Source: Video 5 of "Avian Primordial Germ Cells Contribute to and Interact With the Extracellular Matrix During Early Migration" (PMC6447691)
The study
The authors examine which matrix genes PGCs of early Japanese quail embryos express, and film PGCs and labelled matrix in living transgenic embryos.

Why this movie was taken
It is an enlarged crop of another movie of the lateral germinal crescent (extra-embryonic) of a cultured HH4 embryo. Every cell carries H2B-Cerulean (nuclei, blue) and Dendra2 (cell bodies, green); slowly dividing cells such as PGCs are larger and brighter than their neighbours. Injected anti-fibronectin antibody (AlexaFluor 594) is red. Confocal projections of 3 slices (2.3 µm each), 20x, dorsal view. Anterior is up, the midline out of view to the right, embryonic tissue to the lower right, extra-embryonic tissue to the left and upper left. Scale bar 25 µm. The caption gives 1.5 min intervals and 43 min in total, but the file has only 18 frames, so timing is uncertain. The caption names Video 2 as the parent movie; the text says Video 4, which fits the fibronectin label.

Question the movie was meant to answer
How do individual PGCs behave over time, relative to the fibronectin and the surrounding tissue?

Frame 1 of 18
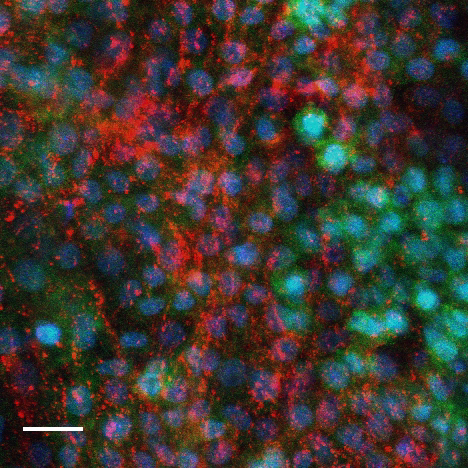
The primordial germ cells (PGCs), founders of sperm and eggs, lie here among somatic cells of the lateral germinal crescent in a gastrulating quail embryo. In birds they are known to gather in this extra-embryonic region and later enter the blood vessels that carry them toward the gonads. Fibronectin, a matrix protein that cells grip through integrins, is assembled around the surrounding tissue layers. It could give PGCs traction, confine them, or simply be carried along with the tissue. The movie asks whether PGCs move on their own against this matrix and their neighbours.

At the start, two strong PGC candidates sit close together near the embryonic border, each with an intense H2B-Cerulean nucleus inside a rounded rim of Dendra2. Slow division probably lets them keep more of both proteins, but brightness is not a germ-cell marker. The moderately bright, crowded cells on the embryonic side may therefore include somatic cells, and a lone bright nucleus on the extra-embryonic side, with little Dendra2 around it, is ambiguous. Fibronectin forms patchy fibrils and puncta, densest across the extra-embryonic tissue and sparse among the crowded cells. The pair lies just beside a rich patch, though a thin projection cannot prove contact. One frame cannot show migration.

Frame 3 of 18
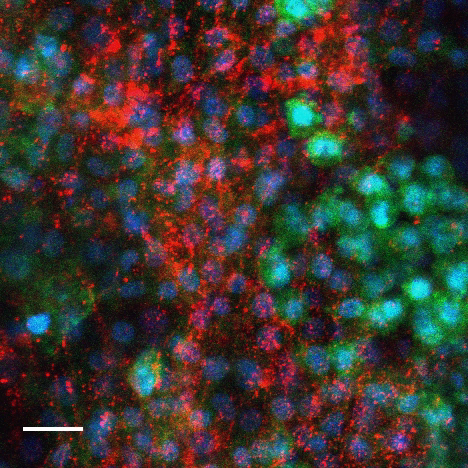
The tissue, its matrix and the PGC candidates are travelling together, so most of this displacement is passive transport rather than PGC migration. The close pair, the lone bright nucleus, nearby somatic nuclei and fibronectin patches all shift about 4 to 8 µm anteriorly and laterally, away from the embryo. The pair's spacing barely changes. Gastrulation movements could carry cells and matrix this way, but drift of the whole embryo would look the same.

Against that shared motion, the pair is changing shape. The anterior cell goes from rounded to angular, its Dendra2 body first bulging laterally and then forming corners, which probably reflects cortical actomyosin activity or short-lived blebs. The posterior cell's nucleus widens and becomes notched, suggesting nuclear deformation; early division is possible, but two separate chromatin masses are not resolved. Cells on the embryonic side also look brighter and sharper, more likely because they shifted in depth than because of new protein. Shape activity without clear displacement relative to neighbours is not yet migration.

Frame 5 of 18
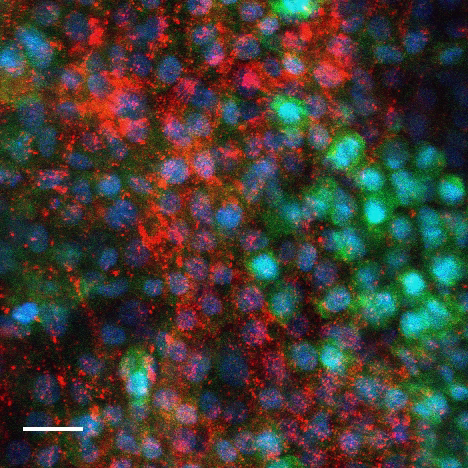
The posterior PGC candidate now migrates on its own, moving against the tissue flow. The anterior cell, nearby somatic nuclei and fibronectin patches keep drifting about 5 µm laterally. The posterior cell instead heads toward the embryo, first posteriorly and medially, then mostly medially, ending next to the border cells. The pair's separation grows from about 15 to 29 µm, and the cell gains roughly 14 µm on its surroundings. Whole-embryo drift cannot explain that, and though interval timing is uncertain, a few µm/min suggests amoeboid crawling, probably driven by actomyosin.

Its nucleus stays single, lengthens on the way and then partly rounds, so the earlier notch more likely reflected deformation than division. The cell moves from the fibronectin-rich patch into sparser matrix without visibly dragging fibrils along, so strong traction on this fibronectin is not evident.

Another bright cell on the extra-embryonic side stretches into a narrow column and probably begins to crawl. Its posterior edge extends about 7 µm past the drifting fibronectin and its nucleus follows by about 4 µm, while its anterior end lags. Nearby nuclei drift less than the matrix, so shear between layers may account for part of this.

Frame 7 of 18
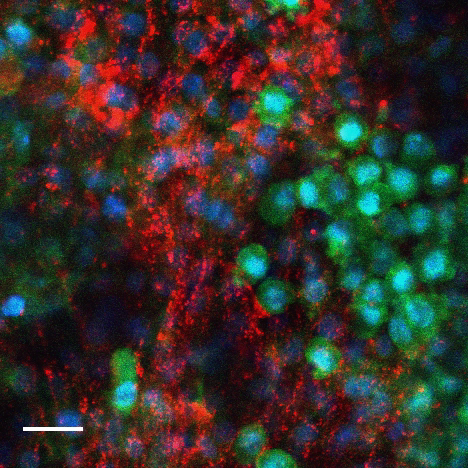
The posterior PGC candidate has nearly finished its run and is rejoining the tissue flow. It first gains about 5 µm anteriorly and medially on the border cells, then drifts with them. Its nucleus becomes round and compact inside an even Dendra2 rim, as if the cell has lost polarity and paused. Migratory germ cells in other animals alternate runs with rounded pauses, so intermittent motility is plausible here. The anterior cell stays with its neighbours, but its Dendra2 edge turns irregular, possibly blebbing without net advance.

The elongated extra-embryonic cell now separates clearly into an anterior Dendra2-rich lobe and a nucleus that slides roughly 7 µm posteriorly against the drift, into the opposite end. Its posterior edge extends first and the nucleus follows, consistent with polarised crawling, although the anterior end stays in place.

Fibronectin strands and rounded border cells look crisper while many somatic nuclei fade, more likely a shift in imaged depth than matrix assembly.

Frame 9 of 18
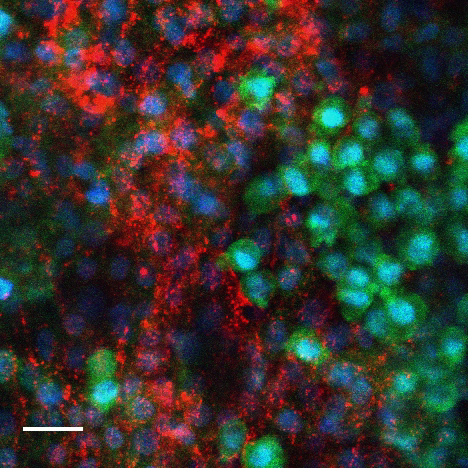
The two original PGC candidates are now mostly passengers. Both travel about 9 µm laterally and anteriorly, nearly matching nearby fibronectin, so the posterior cell's pause holds. Its rim stays rounded, while the anterior cell keeps changing its ragged outline without advancing, so cortical activity alone does not produce migration.

The elongated extra-embryonic cell moves as a whole: its nucleus and Dendra2-rich lobe both miss most of the anterior drift, slipping roughly 4 µm posteriorly past neighbouring nuclei and matrix. The rear is now following, which strengthens the case for polarised crawling, probably with actomyosin contraction bringing it forward.

Other bright cells remodel too. One at the border develops a scalloped posterior edge, possibly small blebs, and another farther posterior stretches from rounded to spindle-shaped, yet both largely keep pace with the tissue. A bright nucleus appears beside the paused candidate, more likely entering the imaged depth than arising by division.

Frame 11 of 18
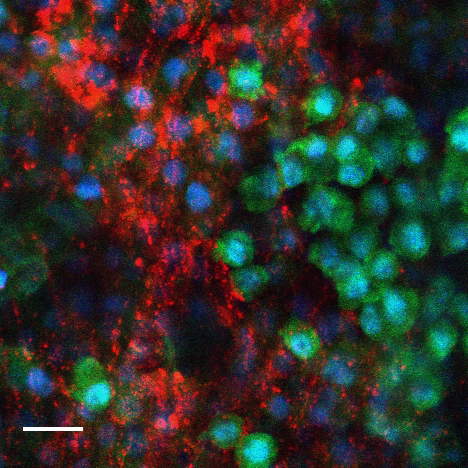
The elongated extra-embryonic cell continues to crawl, and its rear is now catching up. Tissue just around it drifts laterally and mostly anteriorly, yet its Dendra2-rich rear lobe moves about 3 µm posteriorly and its nucleus about 1 µm, so the cell shortens from about 28 to 24 µm while slipping past its neighbours. Extending the front, moving the nucleus and then retracting the rear fits polarised actomyosin-driven migration, though the forces are not labelled.

Of the original two PGC candidates, the posterior one gains at most about 2 µm anteriorly and its Dendra2 rim becomes uneven, so it may be repolarising, but this is too small to call a new run. The anterior cell cycles through lobed and angular shapes and creeps about 3 µm laterally past the nuclei around it, so its restless cortex may now be producing a slow advance into the fibronectin-rich tissue.

The spindle-shaped candidate rounds up again, showing that elongation is reversible and need not lead to migration. The scalloped border cell appears much broader, through spreading or an overlapping cell entering focus. Fibronectin patches drift with the tissue, with no obvious pulling by PGCs.

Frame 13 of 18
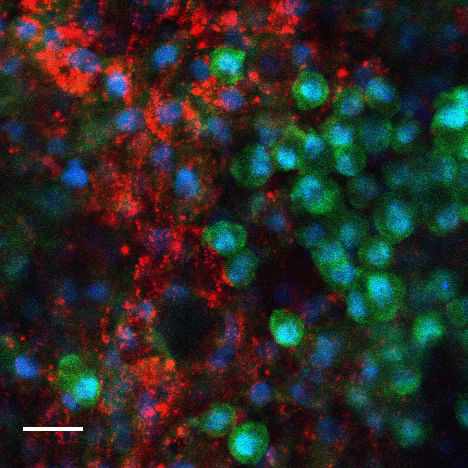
Independent movement is now seen in several cells while the tissue carries everything about 8 µm laterally and anteriorly. The elongated extra-embryonic cell is still crawling: its nucleus and Dendra2-rich rear both miss much of the anterior drift, slipping about 3 to 4 µm posteriorly past their neighbours. Its rear lobe looks smaller, which fits retraction, though part may have left focus.

At the border, a cell lying just lateral to the crowded group gains roughly 3 to 5 µm anteriorly, its trailing Dendra2 body rounding up around the nucleus. Inside the group, one bright nucleus lags about 4 µm posteriorly, so these cells can change neighbours. Either could be a PGC or a somatic cell.

Of the original candidates, the posterior one is a passenger, while the anterior one gains roughly another 2 µm laterally on nearby nuclei, continuing its slow creep. The formerly spindle-shaped candidate briefly becomes angular, then teardrop-shaped, without clear advance, and the scalloped border cell compacts, so its earlier breadth was temporary or partly due to overlap. Most fibronectin patches keep drifting with the tissue, with no visible pulling toward the moving cells.

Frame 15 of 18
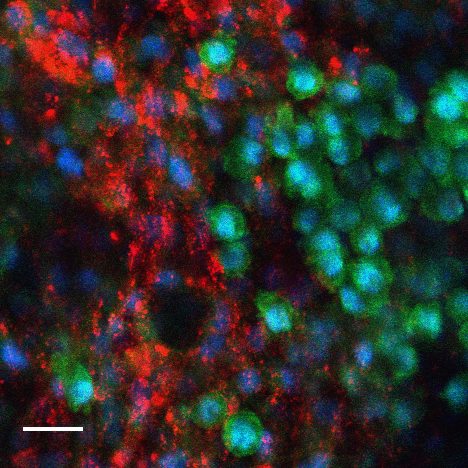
The elongated extra-embryonic cell keeps crawling: while its neighbours drift about 6 to 7 µm anteriorly and laterally, its nucleus holds its place, slipping roughly 6 µm posteriorly past them. Dendra2 now extends beyond the nucleus at the posterior end and the rear lobe fades, which fits front extension with rear retraction, though the lobe may also be leaving focus.

A bright cell at the medial edge of the fibronectin loses its lateral bulge and rounds up, gaining about 4 to 5 µm medially, mostly late in the interval. Its dimmer neighbour largely follows the tissue, so this is probably a short, self-generated move.

The teardrop-shaped candidate enlarges an anterior-lateral protrusion with its nucleus at the opposite end, yet gains no ground: polarity has not become migration. The original pair remain passengers.

Many nuclei, and even an isolated fibronectin spot, lengthen along the drift, so that shared elongation is probably movement between slices rather than cells polarising together.

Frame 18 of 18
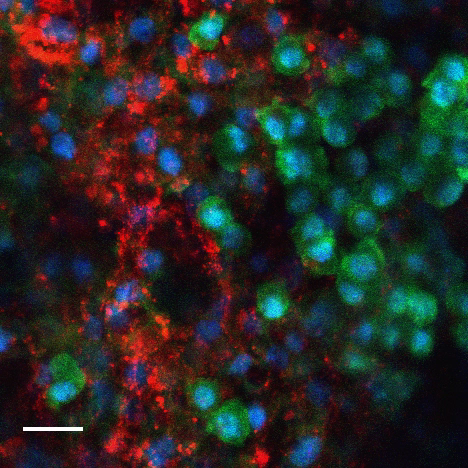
The elongated extra-embryonic cell is still crawling, now as one piece. Its neighbours drift about 7 to 8 µm anteriorly and laterally, yet nucleus and Dendra2 lobe both miss the anterior drift, each slipping some 6 µm posteriorly, and the nucleus also swings laterally. The cell becomes only slightly shorter and broader, about 25 to 23 µm long, and its nucleus stays at the posterior end with the lobe trailing, so polarity persists and no crawl cycle clearly ends. The lobe's outline is clear, so its earlier fading was probably a depth change rather than full retraction.

The teardrop-shaped candidate withdraws its protrusion and rounds up without advancing, while a posterior candidate broadens into a lateral point with little gain. The original pair each gain about 3 µm anteriorly on nearby nuclei. The anterior cell elongates as it does so, which suggests active movement, but because both shift alike, local tissue shear is also possible. A bright cell at the posterior border seems to move medially against the flow, but another cell entering focus could mimic this.

Overall, candidates alternate individual crawling with rounded, passive phases. Fibronectin drifts with the tissue without visible pulling toward them, which argues against large-scale dragging of matrix but not against integrin adhesion.

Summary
Transport by the tissue and bouts of individual crawling together determine where the PGC candidates go. At the stated 1.5 min interval the 18 frames last about 26 min, which is more likely than 43 min: a companion movie with 28 frames is captioned 26 min, so the two durations were probably swapped. Throughout, cells and fibronectin drift anteriorly and laterally, so most displacement is passive. Across the wider parent field this drift is mostly a uniform shift with slight rotation and 3–5% stretching, so bulk movement of the embryo or a broad tissue flow dominates over local deformation.

In frames 3–5 (about 3–6 min), the posterior cell of the starting pair runs medially against this drift at roughly 5 µm/min and widens the gap from about 15 to 29 µm. By frame 7 (9 min) it rounds up and rejoins the flow. Its partner keeps reshaping its outline and creeps only slowly, about 6 µm laterally past its neighbours in frames 9–15.

The extra-embryonic cell polarises from frame 5 and slips about 30 µm posteriorly past its surroundings by frame 18 (26 min), shortening from about 29 to 23 µm after frame 7. This suggests front extension, nuclear movement and rear retraction, probably powered by actomyosin. Fibronectin patches travel with the tissue and are not visibly pulled toward these cells.

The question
The movie answers this partly. PGC candidates behave individually: some run, some creep, some round up, and some change shape while carried along. Independent motion is clearest in frames 3–5, where one cell reverses relative to its neighbours and to fibronectin. Frames 5–18 support slower, longer crawling by the extra-embryonic cell, although shear between tissue layers could contribute. Frames 13–18 show the teardrop-shaped cell rounding up without advancing.

Fibronectin mostly moves with the tissue, and cells visibly neither drag it nor follow its strands. Contact, adhesion and traction remain unresolved in this thin projection; the caption of a companion film reports that antibodies against β1 integrin did not change PGC motility or shape at HH5. Cell identity also rests on brightness, and the changing imaged depth limits tracking.

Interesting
First, the extra-embryonic cell keeps its nucleus toward the leading, posterior end while a Dendra2-rich lobe trails (frames 7–18). Nucleus-forward migration is usual in leukocytes, where it helps cells choose larger passages (PMC12307229). Confidence is moderate; membrane, actin and myosin reporters with deeper stacks, plus myosin inhibition, would test it.

Second, two cells near the medial edge of the fibronectin, one bright and one dimmer, stay about 12–17 µm apart throughout, unlike the starting pair. They may adhere or be recent sisters. Their proximity is clear, but its cause is uncertain; Dendra2 photoconversion for lineage tracing and E-cadherin perturbation could separate these explanations.

Third, a rounded, label-poor area about 25 µm wide becomes distinct by frame 10 and persists, drifting, to frame 18. Fibronectin, a thin Dendra2 process and curved nuclei line much of its edge. It could be a cavity, a tissue fold or a weakly labelled yolky cell, or the changing depth may simply have exposed it. Confidence is low; full-depth imaging with membrane and extracellular fluid dyes would decide.

